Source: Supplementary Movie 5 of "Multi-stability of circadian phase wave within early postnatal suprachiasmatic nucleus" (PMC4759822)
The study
The authors image PER2::LUC bioluminescence in cultured mouse suprachiasmatic nucleus (SCN, the brain's master clock) slices, perturb them with 6 h warm pulses (36.0 to 38.5 °C), and compare them with a mathematical model.

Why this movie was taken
It is a numerical simulation, not a microscope recording. A 60 × 60 square grid stands for an SCN; each point is a small cluster of clock cells with its own randomly assigned period (23.3 to 24.5 h), coupled to its four nearest neighbours by a diffusing transmitter, with no-flux edges. Coupling was switched on at day 0. Between day 46 and day 47 one perturbation is applied equally to all points (a model parameter raised for 3 h, lowering Per2) to mimic the warm pulse. Colour appears to show circadian phase on a cyclic scale; no colour key is given in the frames. Single panel; the printed clock gives days and hours, from 45 d 10 h to 75 d 10 h. No physical length scale.

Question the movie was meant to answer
Does a single uniform perturbation change the spatial pattern of phase across the coupled grid, and if so, how?

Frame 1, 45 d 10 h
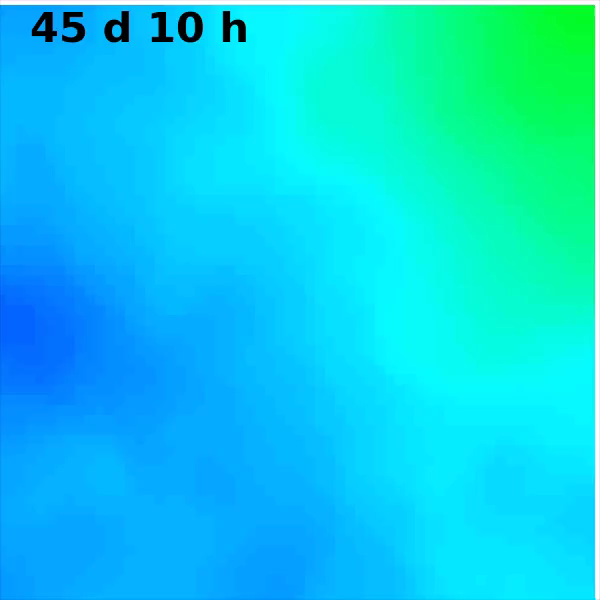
This is a simulated SCN: each grid point stands for a small cluster of clock cells, running a transcription-translation loop in which Per2 rises and falls about once a day. In the real SCN, PER proteins repress their own transcription, and neurons synchronise through transmitters such as VIP. Here each cluster has its own randomly assigned period, and a transmitter diffusing between the four nearest neighbours pulls their phases together. Left uncoupled, clusters with periods of 23.3 to 24.5 h would drift apart by up to about an hour per cycle.

After 45 days of coupling, and before the perturbation, the clusters are locally synchronised but do not share one phase. Neighbours differ only slightly, so phase grades smoothly from one corner to a small patch on the far side, spanning perhaps a quarter of a cycle if the scale is linear. Since periods were assigned at random, domains this much larger than a single cluster point to coupling; the gradient probably reflects chance regional differences in period, perhaps with some remnant of the starting phases. Without a key, I cannot say which end leads.

The coming pulse will lower Per2 equally everywhere. A clock's response depends on its phase, so the test is whether an identical push shifts these regions unequally and reshapes the gradient.

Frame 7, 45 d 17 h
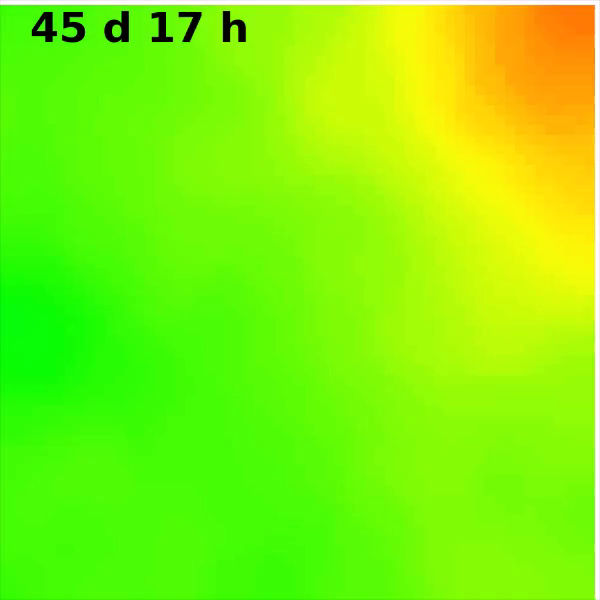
Every cluster is running its daily Per2 loop forward, and the network keeps its phase order as it does so. All regions step through the phase scale in the same direction, and the contours still run diagonally between the same corner and the same far-edge patch. This is free-running coupled behaviour, since the pulse is not due until after day 46.

The direction settles what I left open: the corner leads and the patch trails. About 7 h on, the patch has already moved a little past the phase the corner showed at the start, so it lags by less than 7 h. The regions' rates put the lag at about 5.5 h, a little under a quarter cycle, and most of the grid follows the corner by about 4 h.

Phase therefore appears to sweep across the grid, though nothing need travel: clusters reach each stage at staggered times. Coupled oscillators that are intrinsically faster usually lead, so the corner probably drew shorter periods on average, but individual periods are not shown.

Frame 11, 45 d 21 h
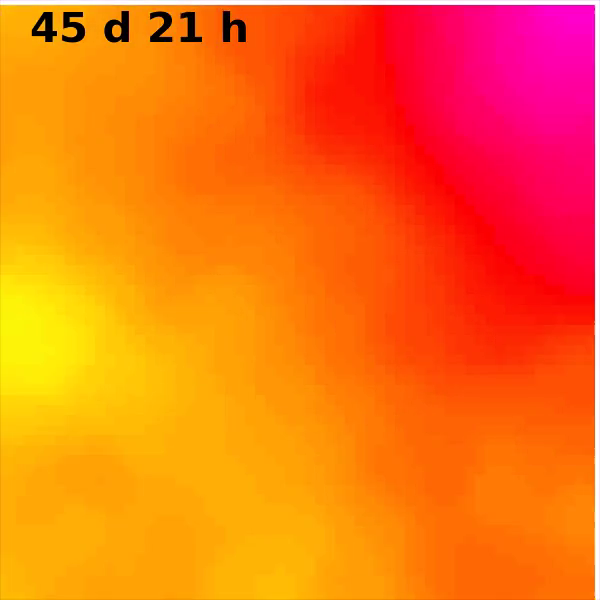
The coupled clusters are still free-running ahead of the printed pulse, and the network carries its staggered timing forward. Every region has advanced in the same direction over these 4 h, and the leading corner, the trailing edge patch and the smaller early and late islands between them have stayed in place. This suggests that local coupling is holding a stable phase order while each Per2 loop turns.

The middle of the grid has about reached the stage the corner showed 4 h ago, confirming that lag directly. The patch is at the stage the middle passed about 2 h ago, so it now trails the corner by about 6 h.

That gap is about half an hour wider than 4 h earlier, because the corner has begun to run slightly fast while the rest keeps its pace. An unpulsed companion run of the model held the same gap almost steady over a day, so ordinary free running is probably not the reason. If displayed phase is estimated over a window of several hours, it could already contain part of the coming response. Either way, this spread means an identical pulse would find the regions at different stages.

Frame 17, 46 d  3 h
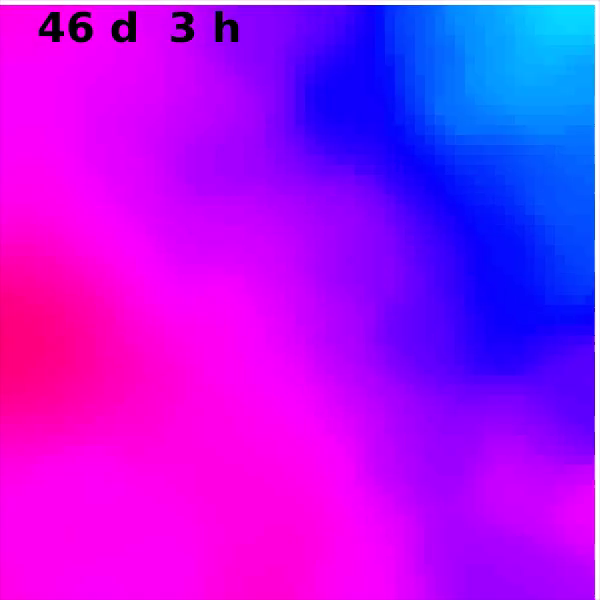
The pulse has now acted on the network: k1b is raised from 1.0 to 1.2 in every cluster at about 46 d 1 h. The label has gone by 46 d 3 h, so the 3 h perturbation has probably just ended or is ending. In related clock models k1b is the Michaelis constant for activation of Per2/Cry transcription. If so here, a higher value makes the activator less effective, which would lower Per2.

No cluster visibly halts or reverses, and coupling still keeps the corner ahead, the patch behind and the islands in place. The regions no longer keep one pace, however. The corner runs about a quarter faster than its free-running rate, the patch and the small late island by the other edge run about a quarter slower, and the corner now leads the patch by about 8 h of phase.

The identical push thus seems to speed clusters at an early stage and slow those at a later one, the mark of a phase-dependent response. The gap had begun to widen before the printed pulse, so the exact start of the response is uncertain; comparing lags in later cycles should tell how much of it lasts.

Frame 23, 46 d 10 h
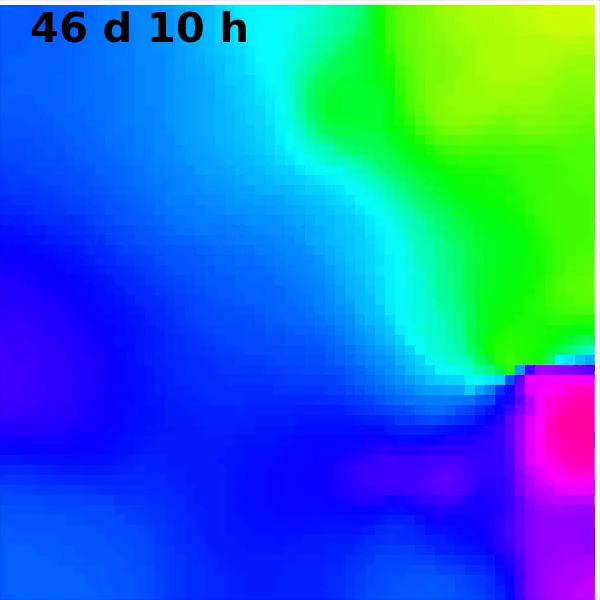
The equal pulse has produced an unequal response. By 46 d 6 h, probably 2 to 3 h after it ended, clusters on the edge between the leading corner and the small late island ran backward in displayed phase, while the rest ran forward. By 46 d 10 h most of this enlarged patch cycles forward again, about 8 h behind where free running would have put it.

The forward-running clusters were shifted too, in opposite directions. The corner region has gained 2 to 4 h, while the middle and the old trailing patch have each lost about 2 h. The old 4 h lag of the middle has therefore doubled, and a steep front is forming between corner and middle.

Stage at the pulse explains the sign of the shift: clusters up to about 2 h behind the corner were mostly advanced, and those more than 3 h behind were delayed. It does not explain the size, since clusters 3 to 4 h behind lost anything from under 1 h to about 9 h. The reset clusters, pulled between early and late neighbours, may have had weaker rhythms and so been easier to reset. Coupling has not smoothed the boundary: phase contours crowd almost to a point, a possible forerunner of a phase singularity.

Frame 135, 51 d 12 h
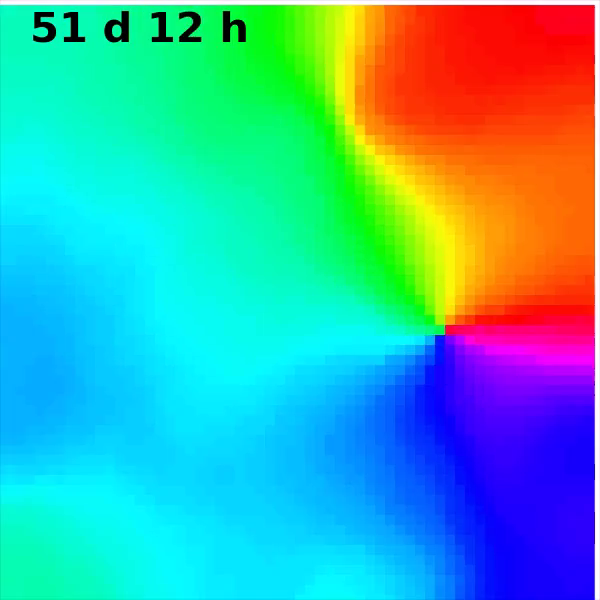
The network now runs as a rotating phase wave. The forerunner became a true phase singularity early in this interval: at 46 d 12 h two pivots of opposite sense appear along the boundary between corner and reset patch. The one beside the edge is gone by 46 d 14 h, probably out through that edge. The other, left unpaired, moved about five grid points inward by 47 d 3 h and has since held its place to within about a point.

Around it clusters occupy every stage of the Per2 loop: the middle trails the corner by about 11 h, the reset patch trails the middle by about 5 h, and the corner follows the patch some 8 h later. The wave circles counter-clockwise. The patch had fallen more than half a cycle behind the corner, so coupling joined it to the corner's next cycle.

The front between corner and middle nearly tore a second time. From 46 d 21 h to about 48 d 3 h a few clusters at its kink broke from their neighbours, briefly forming a second pair of pivots side by side, and coupling healed it. Local coupling now probably sustains the rotation, since smoothing cannot undo a full turn unless the pivot leaves through an edge or meets its opposite. Clusters at the pivot probably cycle weakly, but amplitude is not shown.

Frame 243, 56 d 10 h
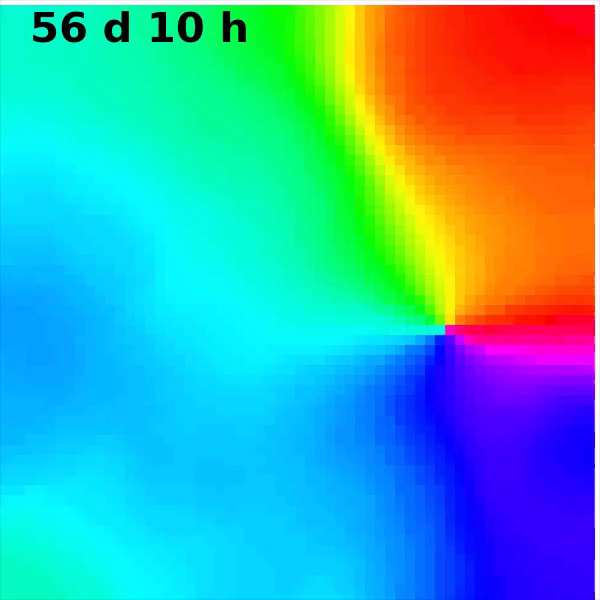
The network has settled into its rotating state, and five more turns have left it almost unchanged. Nearly every cluster is back at the stage it held 118 h ago, so the regions share a period of about 23.6 h, inside the assigned range. Slower and faster clusters therefore remain close to frequency-locked, with their differences held as nearly fixed lags: middle about 11 h after the corner, reset patch about 5 h later, corner again some 8 h after that. The corner gains on the middle by only about a quarter of an hour over the five turns.

The pivot has stayed within about one grid point, and the wave still turns counter-clockwise. Probably the local mix of periods pins it, since a freely drifting pivot could have left through the nearby edge. Coupling has only straightened a kink in the steep phase front between corner and middle.

Ten days after a 3 h push, the same clusters, presumably with the same periods and coupling, have not returned to their old gradient. The network thus appears able to hold at least two long-lived phase patterns, and the pulse moved it from one to the other.

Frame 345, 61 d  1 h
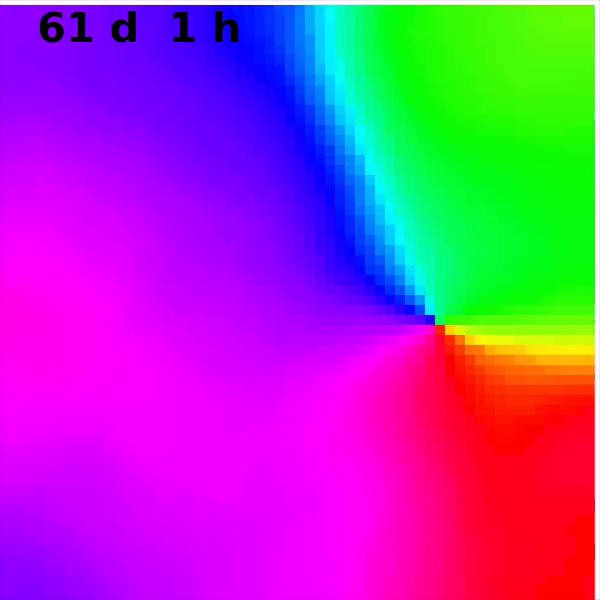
The network is still in the same rotating state, now about two weeks after the pulse. Four more turns brought the clusters back to their 56 d 10 h stages shortly after 60 d 8 h, so the shared period remains about 23.6 h. The pivot shifts by only about one grid point, back and forth within each turn, so it is not drifting toward the nearby edge.

Over one full day, the rotation is uneven. Any given stage takes most of 9 h to creep across the narrow front between corner and middle, then covers the broad middle in about 3 to 4 h. Each domain is therefore nearly synchronous inside, with the lag concentrated in steep fronts. Local coupling probably holds these domains together while the trapped full turn keeps the fronts from smoothing away.

The middle's lag behind the corner is still growing slowly, to about 11.5 h, and the broad interior is at 12 to 13 h, nearly antiphase; the patch trails the middle by 4 to 5 h. Such opposed domains would probably blunt a summed PER2 rhythm, though no summed signal is shown.

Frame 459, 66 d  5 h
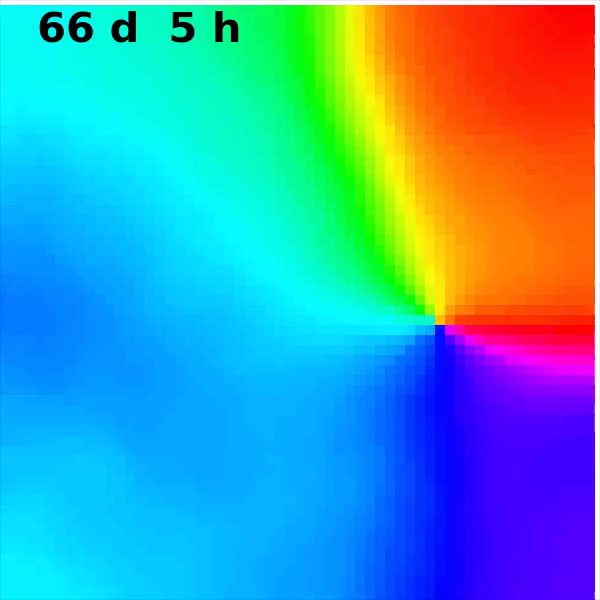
The network is still locked in its rotating wave, now about 20 turns after the pulse, and shows no sign of relaxing toward the old gradient. Nearly every cluster at 65 d 23 h repeats its 61 d 1 h stage, so five turns again give a shared period of about 23.6 h. As expected, at 66 d 5 h the clusters are slightly past their stage of 24 h earlier. The pivot stays within about one grid point, and the steepest part of the front still drops about 1 h of phase per cluster. The middle now trails the corner by about 12 h, so the old gradient is receding further, if anything.

Clusters touching the pivot differ sharply in stage from their immediate neighbours, so the transmitter they receive is probably a mix of nearly cancelling rhythms, which would help keep them weak.

The shared period lies below the 23.9 h midpoint of the assigned range. Coupling, rotation or the actual mix of periods could each explain that; the movie cannot separate them.

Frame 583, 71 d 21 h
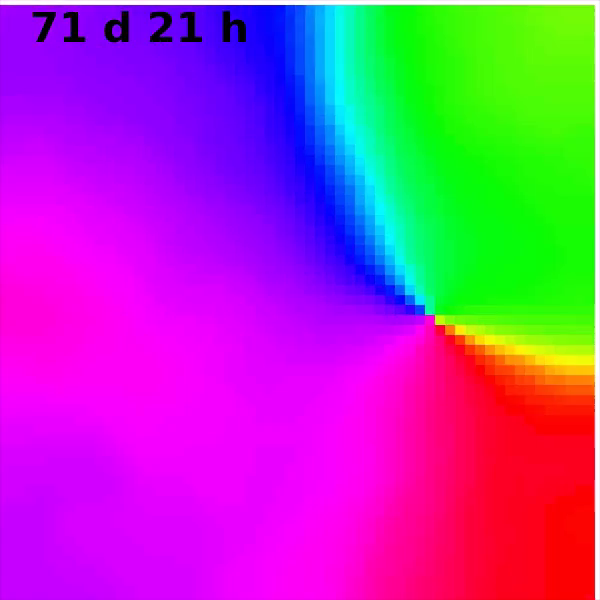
The simulated network is still held in its rotating wave, nearly 26 days after the single pulse. Five turns after 66 d 5 h, at 71 d 3 h, nearly every cluster was back at about the same stage, so the shared period remains close to 23.6 h. The pivot has begun to creep: averaged over whole turns, it now sits about one grid point from its place at 61 d, away from the nearby edge. Such slow movement does not threaten the rotation. The steepest part of the front is as steep as before, so coupling is still not smoothing the pattern away.

The middle now trails the corner by about 12 h and the broad interior by close to 13 h, essentially antiphase, while clusters nearest the front lag by about 10 h. Two large regions therefore run nearly opposite Per2 loops at almost one frequency.

This persistence supports two long-lived patterns rather than a slow recovery. Real SCN tissue, with its less regular wiring and cellular noise, may not hold a pivot so long: in cultured slices, singularities made by a heat pulse lasted about 3 days [PMC9203024].

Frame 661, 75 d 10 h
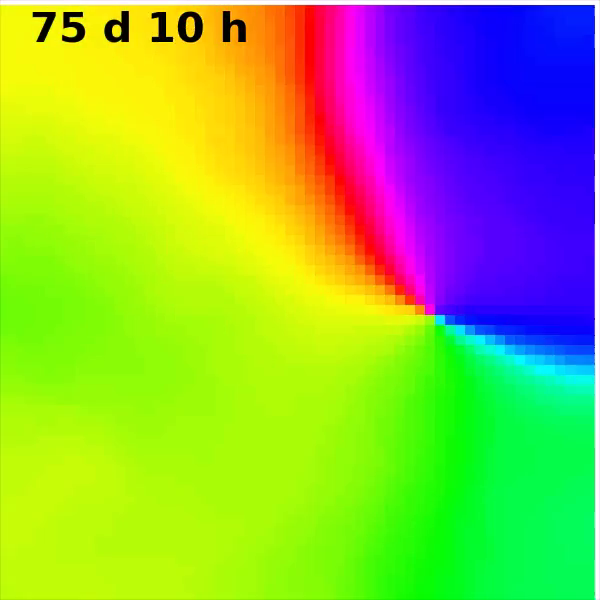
The network finishes the movie still in its rotating wave, a little over 29 days and about 30 turns after the pulse. Between 74 d 10 h and 75 d 10 h every region completes one loop and ends slightly ahead, as a shared 23.6 h period predicts, and the pivot holds to about one grid point over that turn. The broad middle trails the corner by 12 to 13 h, the reset patch trails the middle by 4 to 5 h, and the corner follows the patch after about 7 h. The corner has gained about 2 h on the middle since 47 d, so the pattern is nearly, but not perfectly, fixed.

The movie's answer is therefore yes: one push, identical everywhere, converted a graded phase pattern into lasting rotation, probably because clusters differed in phase and perhaps amplitude when it arrived. Coupling then preserved the change. The old gradient was seen here for under a day; an unpulsed companion run, to day 30, loses its pivots within the first days and settles into a similar gradient, which suggests that the rotation would not have arisen unprompted.

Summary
The simulated SCN clusters each run a daily Per2 loop at their own period, while a transmitter diffusing between neighbours pulls their phases together. From 45 d 10 h, the coupled clusters held a smooth gradient, with a patch at the far edge 5 to 6 h behind the leading corner. The pulse ran from about 46 d 0 h to 46 d 3 h. By 46 d 10 h the corner region had gained 2 to 4 h, the middle had lost about 2 h, and clusters on the edge between the corner and a small late island had been set back by about 8 h.

At 46 d 12 h two opposite pivots appeared on that boundary. One was gone by 46 d 14 h, probably through the edge; the other moved inward and stayed. A second tear in the front healed by 48 d 3 h. The network then rotated counter-clockwise around the single pivot until 75 d 10 h, about 30 turns at a shared period near 23.6 h. The broad middle's lag behind the corner grew slowly from about 10.5 h to 12 or 13 h; the reset patch follows 4 to 5 h after the middle, and the corner again about 7 h later. Coupling probably preserves this full turn because local smoothing cannot remove it.

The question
Yes: in this run, one perturbation applied equally to all clusters was followed by a lasting change of spatial pattern, from gradient to rotating wave. The frames at 45 d 10 h and 45 d 21 h show the ordered gradient, 46 d 3 h to 46 d 10 h the unequal response, 46 d 12 h the birth of the pivot, and 51 d 12 h, 66 d 5 h and 75 d 10 h every phase meeting there.

The change in pattern is clear. Its cause is answered in part: the timing implicates the pulse, and an unpulsed companion run settles into a similar gradient with no pivot after its first days. Clusters were advanced or delayed according to their stage, which fits other network models, where singularities are most numerous when a uniform push arrives near the unstable point of the phase response [PMC9203024]. The same kind of pulse at about 91 d, in the companion movie, removes the pivot, so the outcome depends on the state the pulse meets. Amplitude, individual periods and transmitter stay hidden. In cultured slices, heat-pulse singularities lasted about 3 days [PMC9203024], far less than here.

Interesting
1. The pivot creeps. After moving about five grid points inward in its first 15 h, it hovers within about one point, then shifts slowly by about another between 61 d and 73 d, away from the nearby edge. With the growing lag of the middle, this suggests that the rotation is still slowly evolving. Fairly sure of the movement, unsure of its cause. Test: track it for months, with periods reshuffled.

2. A core cluster does not complete the loop. From about 51 d to 54 d, and again from 56 d to 59 d, one cluster beside the pivot shows no net cycle while its neighbours complete three. The pivot probably circles it each day. Nearly cancelled transmitter input and a weak rhythm would explain this. Moderately sure, since phase is poorly defined at low amplitude. Test: plot Per2 amplitude there, or look for a low-amplitude core in PER2::LUC slices.

3. The dividing line was set by stage. Clusters up to about 2 h behind the corner were mostly advanced and those more than 3 h behind were delayed, so the new front follows an old phase contour. The pivot formed where that contour met the edge near the late island; strained phase differences or the no-flux edge may have favoured this spot. Moderately sure of the link, unsure of why there. Test: vary pulse time, move the island inward, or use periodic edges, where pivots must remain in opposite pairs.

